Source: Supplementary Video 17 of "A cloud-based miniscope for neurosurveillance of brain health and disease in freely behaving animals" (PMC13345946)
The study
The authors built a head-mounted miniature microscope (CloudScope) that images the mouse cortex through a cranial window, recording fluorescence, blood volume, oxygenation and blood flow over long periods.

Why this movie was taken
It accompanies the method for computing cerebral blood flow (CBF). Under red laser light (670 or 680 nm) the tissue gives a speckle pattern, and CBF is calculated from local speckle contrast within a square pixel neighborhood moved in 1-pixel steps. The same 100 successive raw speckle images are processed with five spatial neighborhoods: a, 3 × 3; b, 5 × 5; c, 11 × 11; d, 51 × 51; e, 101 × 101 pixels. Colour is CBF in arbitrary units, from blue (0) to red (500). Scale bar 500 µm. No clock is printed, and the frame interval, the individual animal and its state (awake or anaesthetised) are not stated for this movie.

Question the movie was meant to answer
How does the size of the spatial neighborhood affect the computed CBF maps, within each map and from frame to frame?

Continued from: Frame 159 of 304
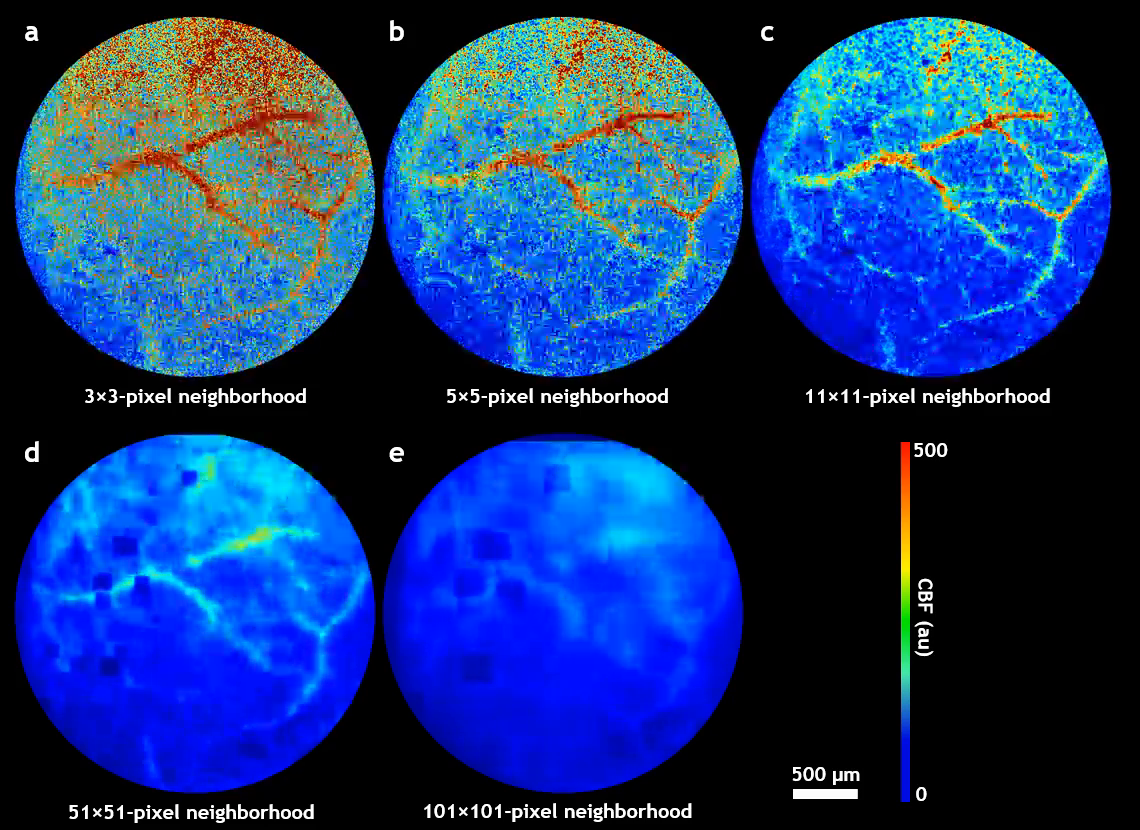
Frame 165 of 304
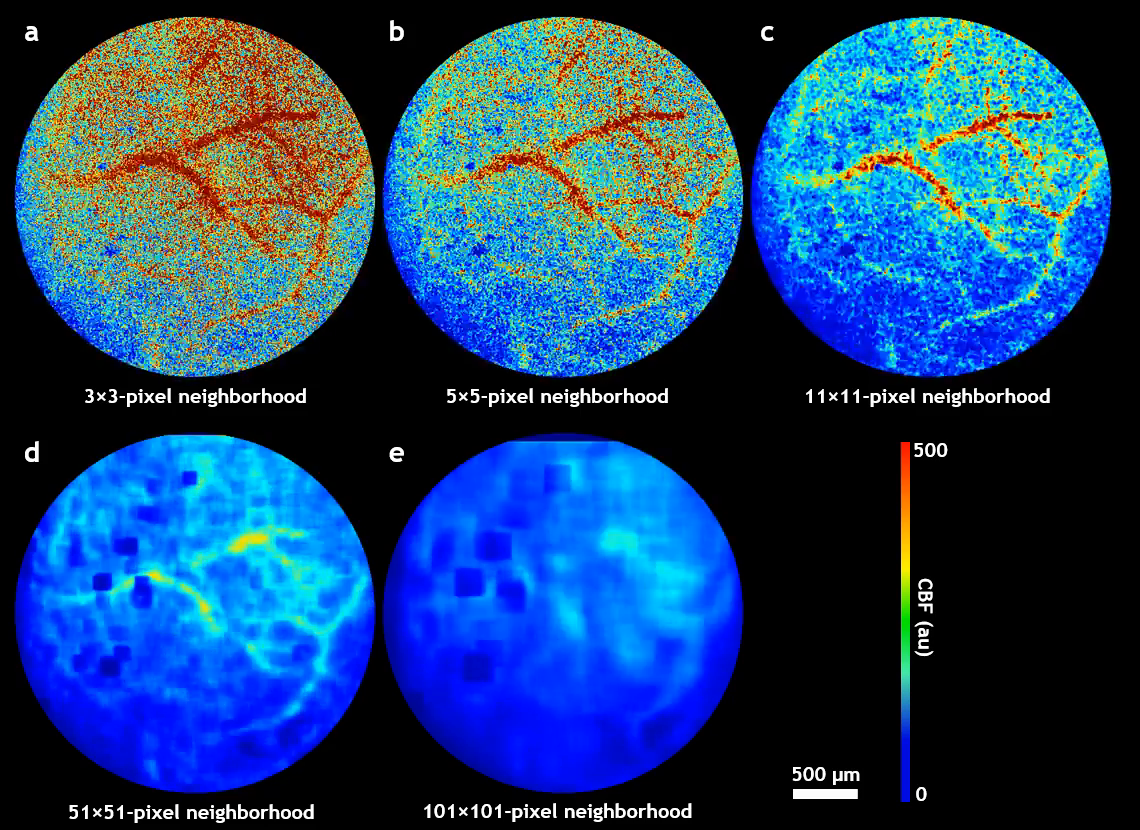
The cortical flow index first evens out, then rises across the whole window in two changes of raw image, to its highest level so far. The upper parenchyma and top vessel drop from their peak, then upper, central and lower tissue, both trunk forks and the curved artery climb together. Central tissue gains most, by about 35 to 40% on both sides. The lower-left cortex rises by about a quarter, although it remains the lowest-reading tissue. At 51 × 51 the forks reach their strongest signal of this interval and the artery's lower arc returns.

Recovery of the lower cortex this quickly makes a lasting loss of flow there unlikely. A rise shared by every region within one raw image is what a pulse or slight movement lasting through the exposure should produce. The curved-artery side looks brighter largely because its tissue starts higher; its proportional gain is only slightly greater, perhaps reflecting denser vessels.

Several square patches now surround small low-index spots in the finer maps, including two along the trunk. Their growth with neighborhood size strengthens the case for fixed spots over ischemia.

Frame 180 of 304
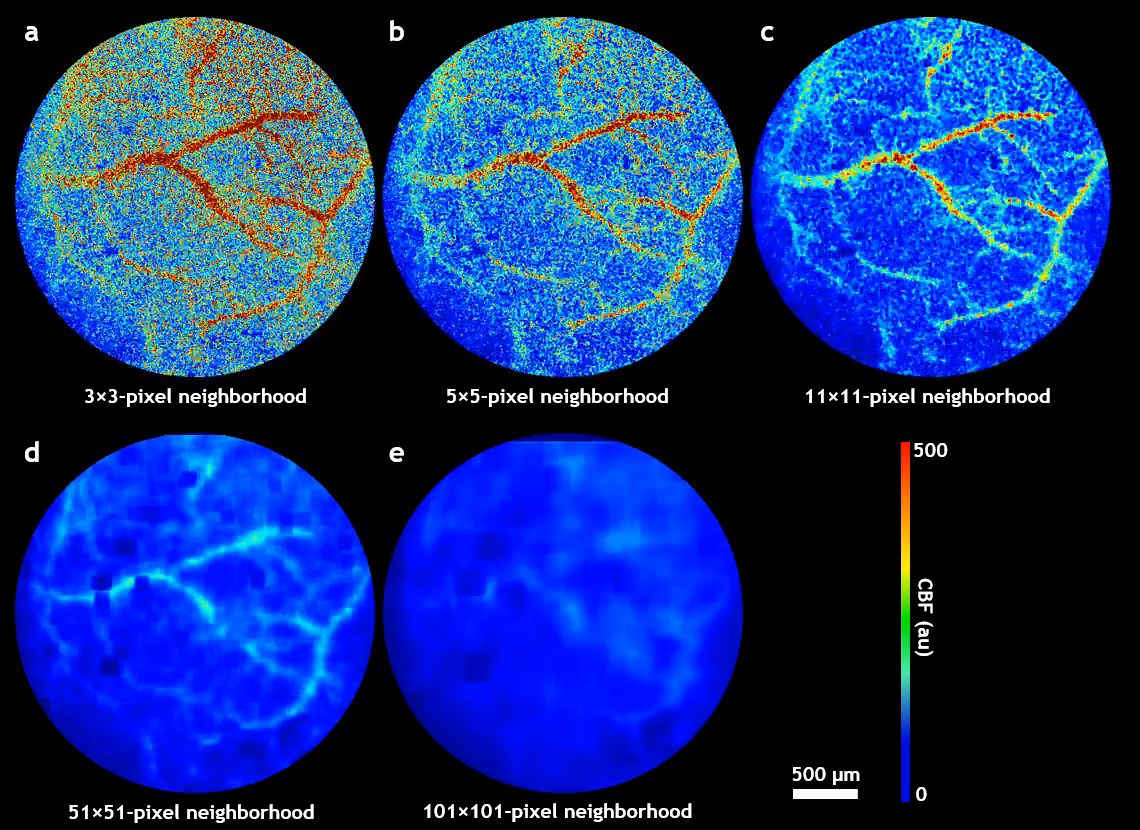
The cortex falls out of its broad peak, rises again at frame 174 and then settles into a moderately quiet state. After one repeated raw image, parenchyma and trunk drop together. The next rise is strongest in the upper tissue and the curved artery's side, while the lower cortex gains little; two further drops follow, in which the lower cortex falls last. The two peaks are three raw images apart, so a cardiac rhythm is possible, but two peaks without a frame interval cannot separate it from repeated movement.

The vessels do not fall equally: at 51 × 51 the trunk loses its strongest signal, while the curved artery's lower arc remains clear. This difference mainly follows location, because the arc lies in the lower cortex, which has dropped least. At 11 × 11 the trunk loses about a fifth of its signal while the tissue around it loses about a third, so this venous trunk is steadier than the tissue, not more pulsatile.

Low parenchymal signal lets thin left-side and lower branches reappear at 11 × 11. The trunk's upper fork is easier to follow to its root at 51 × 51 despite its lower index, further evidence against blockage. At 101 × 101 the square patches fade with their surroundings, as static spots would.

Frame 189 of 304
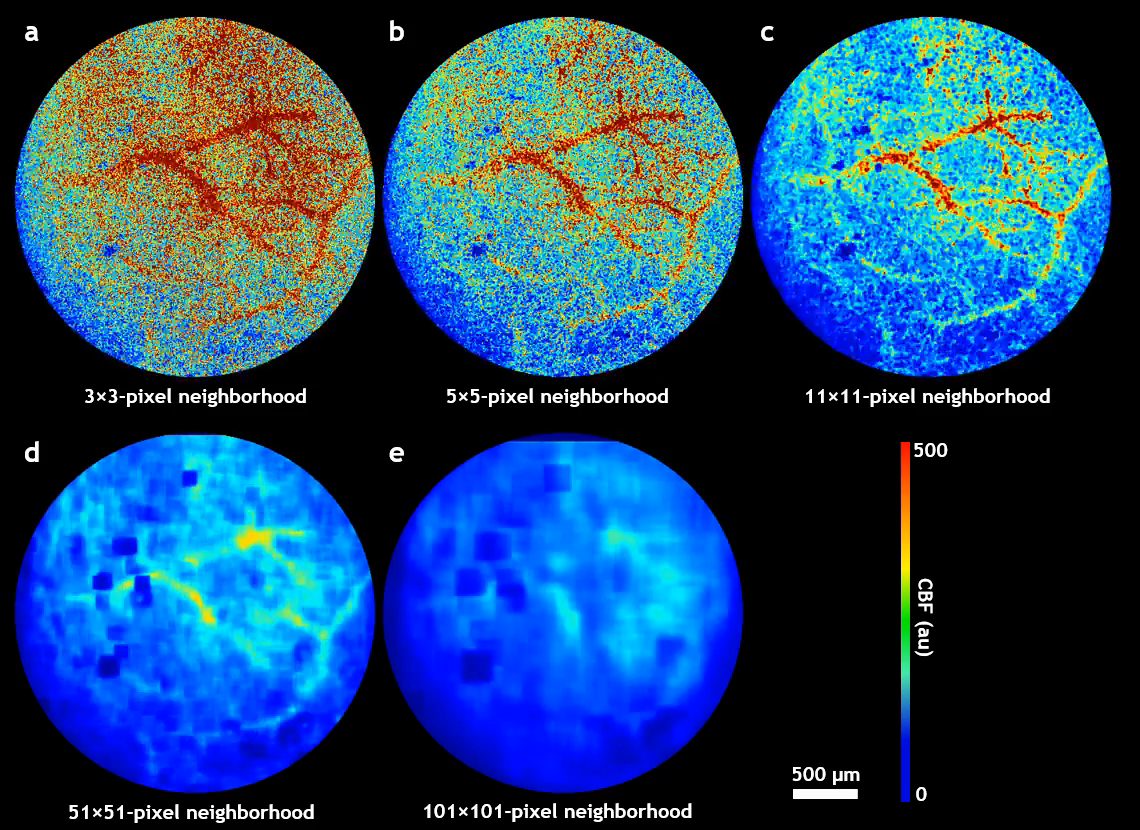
The cortex first dips slightly further, then its flow index climbs in two steps to its highest state so far. The first step lifts the upper tissue, the curved artery's side and most of the pial tree. The second spreads the rise into central, left and lower parenchyma and strengthens both trunk forks. Central tissue ends 65 to 75% higher than at the start of this interval and lower-left tissue about a third higher, although that cortex still reads lowest.

The vessels rise less than the tissue around them. At 11 × 11 the venous trunk gains about 17%, the curved artery's outer limb about 27% and the arterial side branch about 40%. The lower arc also rises, but looks fainter because the tissue beside it rises too. A larger arterial gain would fit a pulse, whereas so strong a rise in tissue fits added blur from movement; both may act. The display clips at its maximum in parts of the trunk, which slightly understates its gain. Short branches beside the upper fork intensify, so peaks do not simply blur small vessels away.

Small low-index spots at 5 × 5 and 11 × 11 rise little, and squares enclose them at larger neighborhoods, as expected of static scatterers. One may deepen the notch at the root of the upper fork.

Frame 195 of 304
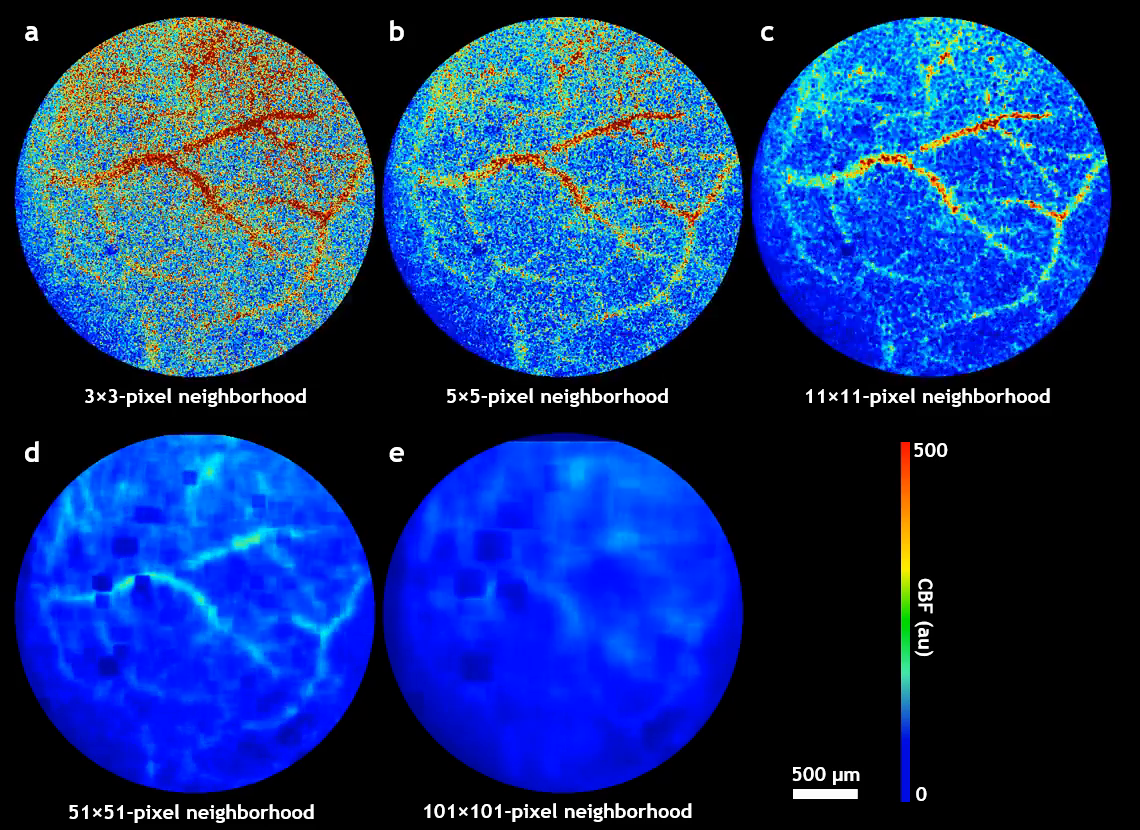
The cortex falls out of its broad peak in two drops after one raw image repeats, ending near its usual level. Central and lower parenchyma quieten first while the upper tissue and trunk's upper fork stay relatively high, then these fall too. At 11 × 11 the trunk loses about a tenth of its signal, the curved artery's outer limb about a fifth and its lower arc about a quarter, while central tissue loses 35 to 45%. The venous trunk is thus the steadiest part of the tree here. A stronger arterial swing is what a pulse would give, although the large fall in tissue suggests that movement blur may also be ending.

Different small vessels stand out in each state. The short branches beside the upper fork, prominent at the peak, fade at 11 × 11 as their own surroundings drop, whereas long fine branches along the left rim and lower cortex emerge from quiet tissue. In the tracer map of Supplementary Video 4 both groups are mainly late-arriving, so this is not a contrast between arterioles and venules.

At 101 × 101 little vascular pattern survives, and the square patches fade with their surroundings. Without the trace of the finer maps, this state could be mistaken for poor perfusion.

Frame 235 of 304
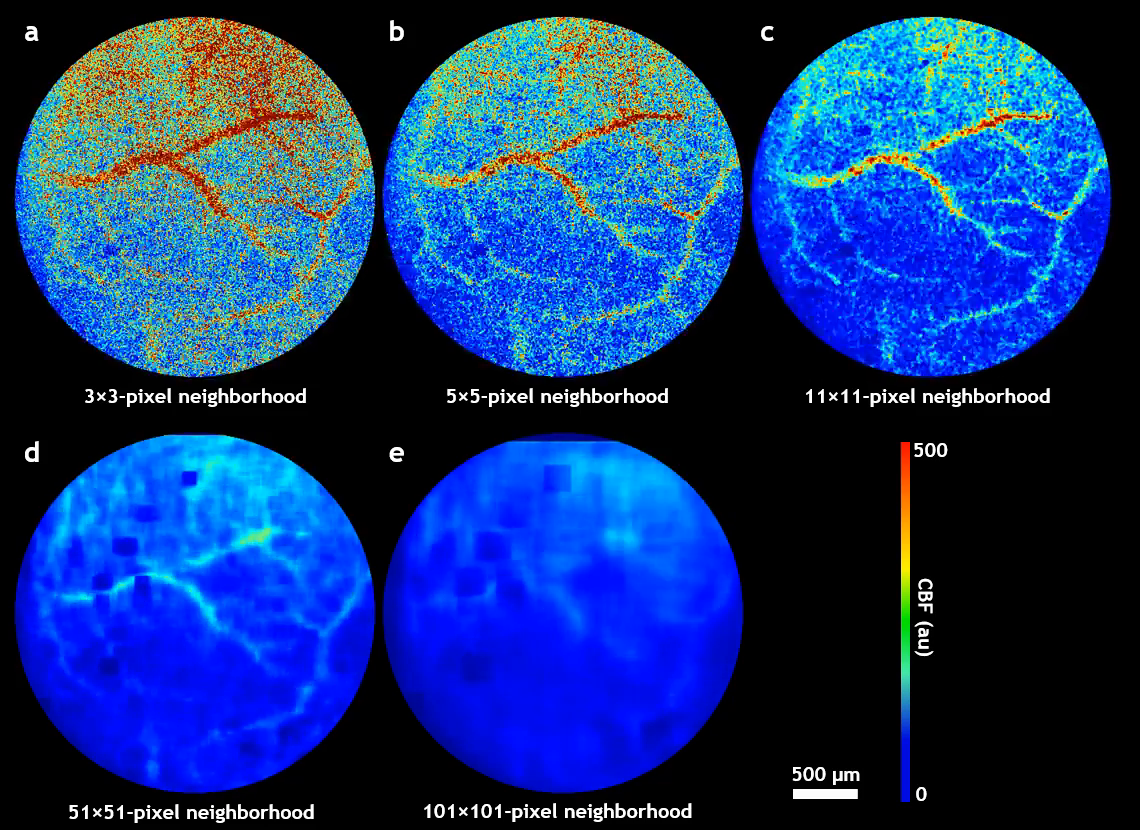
The cortex first falls to its quietest state so far, near frame 198, then passes through a long series of rises before ending with its flow index split, high in the upper tissue and low across the lower half. Most rises in this series belong to the lower cortex: at frames 201, 208, 214 and 220 it climbs by about a fifth or more above its usual level while the upper tissue stays level or falls. A broad rise at frame 223 includes the top. At frame 226 the upper tissue drops sharply, and by frame 232 the pattern has reversed.

These states differ mainly in whether upper or lower tissue is high, with a boundary running across the window at 3 × 3 and 5 × 5 and both sides changing together. Row-by-row exposure during a heartbeat or whole-brain movement would explain this better than blood redistributed between halves of one bed, though the exposure scheme is not stated. The drop at frame 226 is somewhat deeper on one side, so a smaller regional effect is also present.

The curved artery brightens with its side branch, then dims with the lower cortex. Left-rim and lower branches sharpen again as surrounding tissue quietens. At 101 × 101 a square beside the top vessel re-emerges against its brighter surroundings, as a static spot would.

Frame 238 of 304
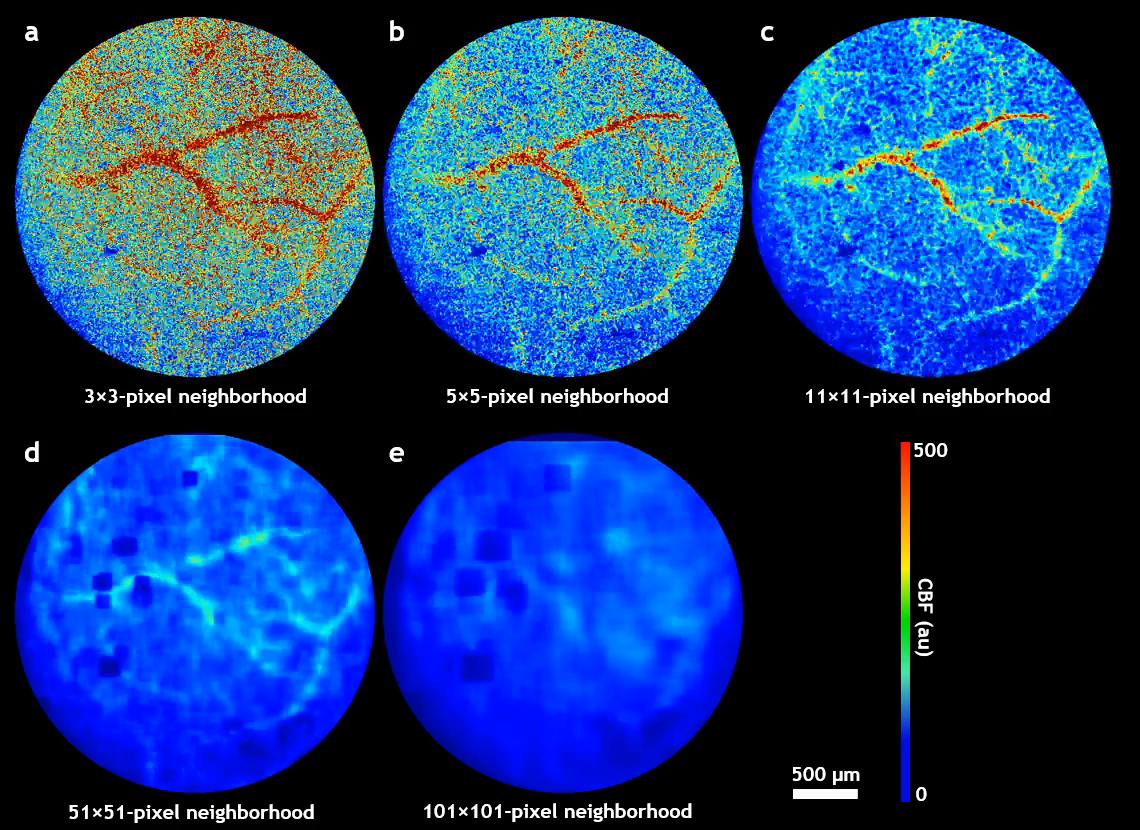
The cortex holds one flow pattern while a raw image repeats, then in a single step its high flow index moves from the upper tissue into the central and lower cortex. The upper parenchyma and the brightest stretch of the upper fork drop, while central tissue rises by about 30% on both sides and the lower cortex by about 20%. The curved artery's outer limb and side branch strengthen by about a third or more. A pulse or whole-brain movement sampled by sequential rows could produce that, as in the earlier upper-to-lower reversal around frame 156.

The veins follow their location rather than acting as one: the upper fork falls with the upper tissue, the lower fork rises with the central tissue and the trunk between them hardly changes. This again suggests a row-related event, not a redistribution of drainage between tributaries.

Left-rim branches sink into brighter parenchyma at 11 × 11, probably losing contrast rather than blood. The low spot in the lower-left cortex stays low at 5 × 5 as its surroundings rise, and its squares sharpen at 51 × 51 and 101 × 101, as a static scatterer would.

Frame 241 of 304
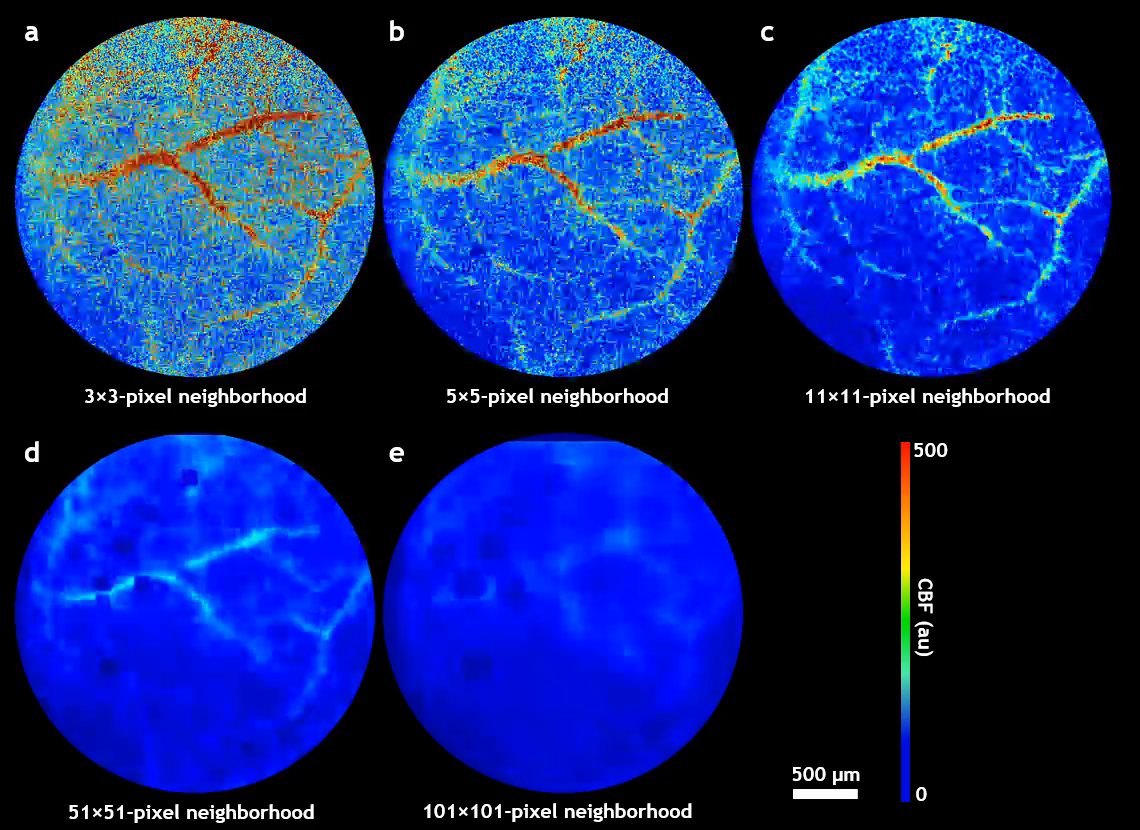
The cortex holds its central and lower peak while one raw image repeats, then its flow index falls everywhere in a single step, to the lowest state so far. Central and lower parenchyma drop most, by 30 to 40%, leaving some raised signal in the upper tissue at the finer scales. The upper-then-lower sequence thus closes with a quiet phase, so the rise was brief, as a pulse or slight brain movement would be. It gives no evidence of sustained hyperemia.

The vessels fall unequally. The side branch supplied by the curved artery loses about 40% of its signal at 11 × 11, whereas the venous trunk loses only about a tenth and the upper fork and curved artery remain clear. An arterial branch may well be more pulsatile than a large vein, but the tissue around the branch fell by about a third, so movement blur could have inflated both.

Left-rim branches reappear as the tissue quietens, though compression coarsens the finest detail. At 101 × 101 the vascular pattern nearly vanishes and the square patches fade with their surroundings, again as static spots would.

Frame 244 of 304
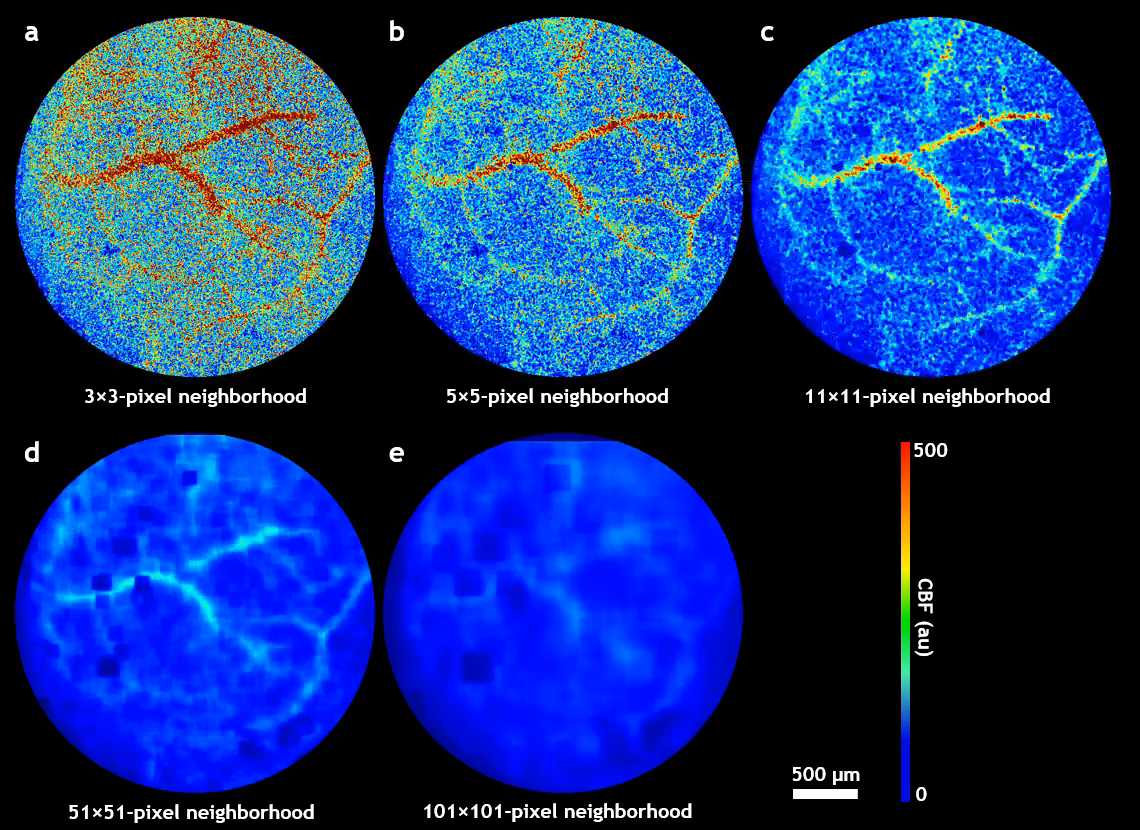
The cortical flow index holds in its quiet state while one raw image repeats, then rises in one step, chiefly in the lower cortex, which gains about two thirds on the left and half on the other side. Central-left tissue gains about a quarter, but the central tissue on the curved artery's side only a tenth. Image rows alone cannot explain that lag, so a smaller regional difference, in movement or in vessels, must be added. The window as a whole only returns to near its usual level. A pulse sampled too sparsely or slight brain movement would both fit.

At 51 × 51 the proximal lower fork strengthens and the curved artery's lower arc returns; at 11 × 11 the arterial side branch recovers only partly. The distal lower fork gains signal but looks more broken, because compression had smoothed the previous image and its speckle grain is now restored. No flow stoppage is indicated.

A fine branch looping from the trunk into the lower-left cortex is now easier to follow at 11 × 11, even though the tissue around it has risen; compression may also have hidden it before. The lower-left low spot stays low as its squares sharpen, again fitting a static scatterer.

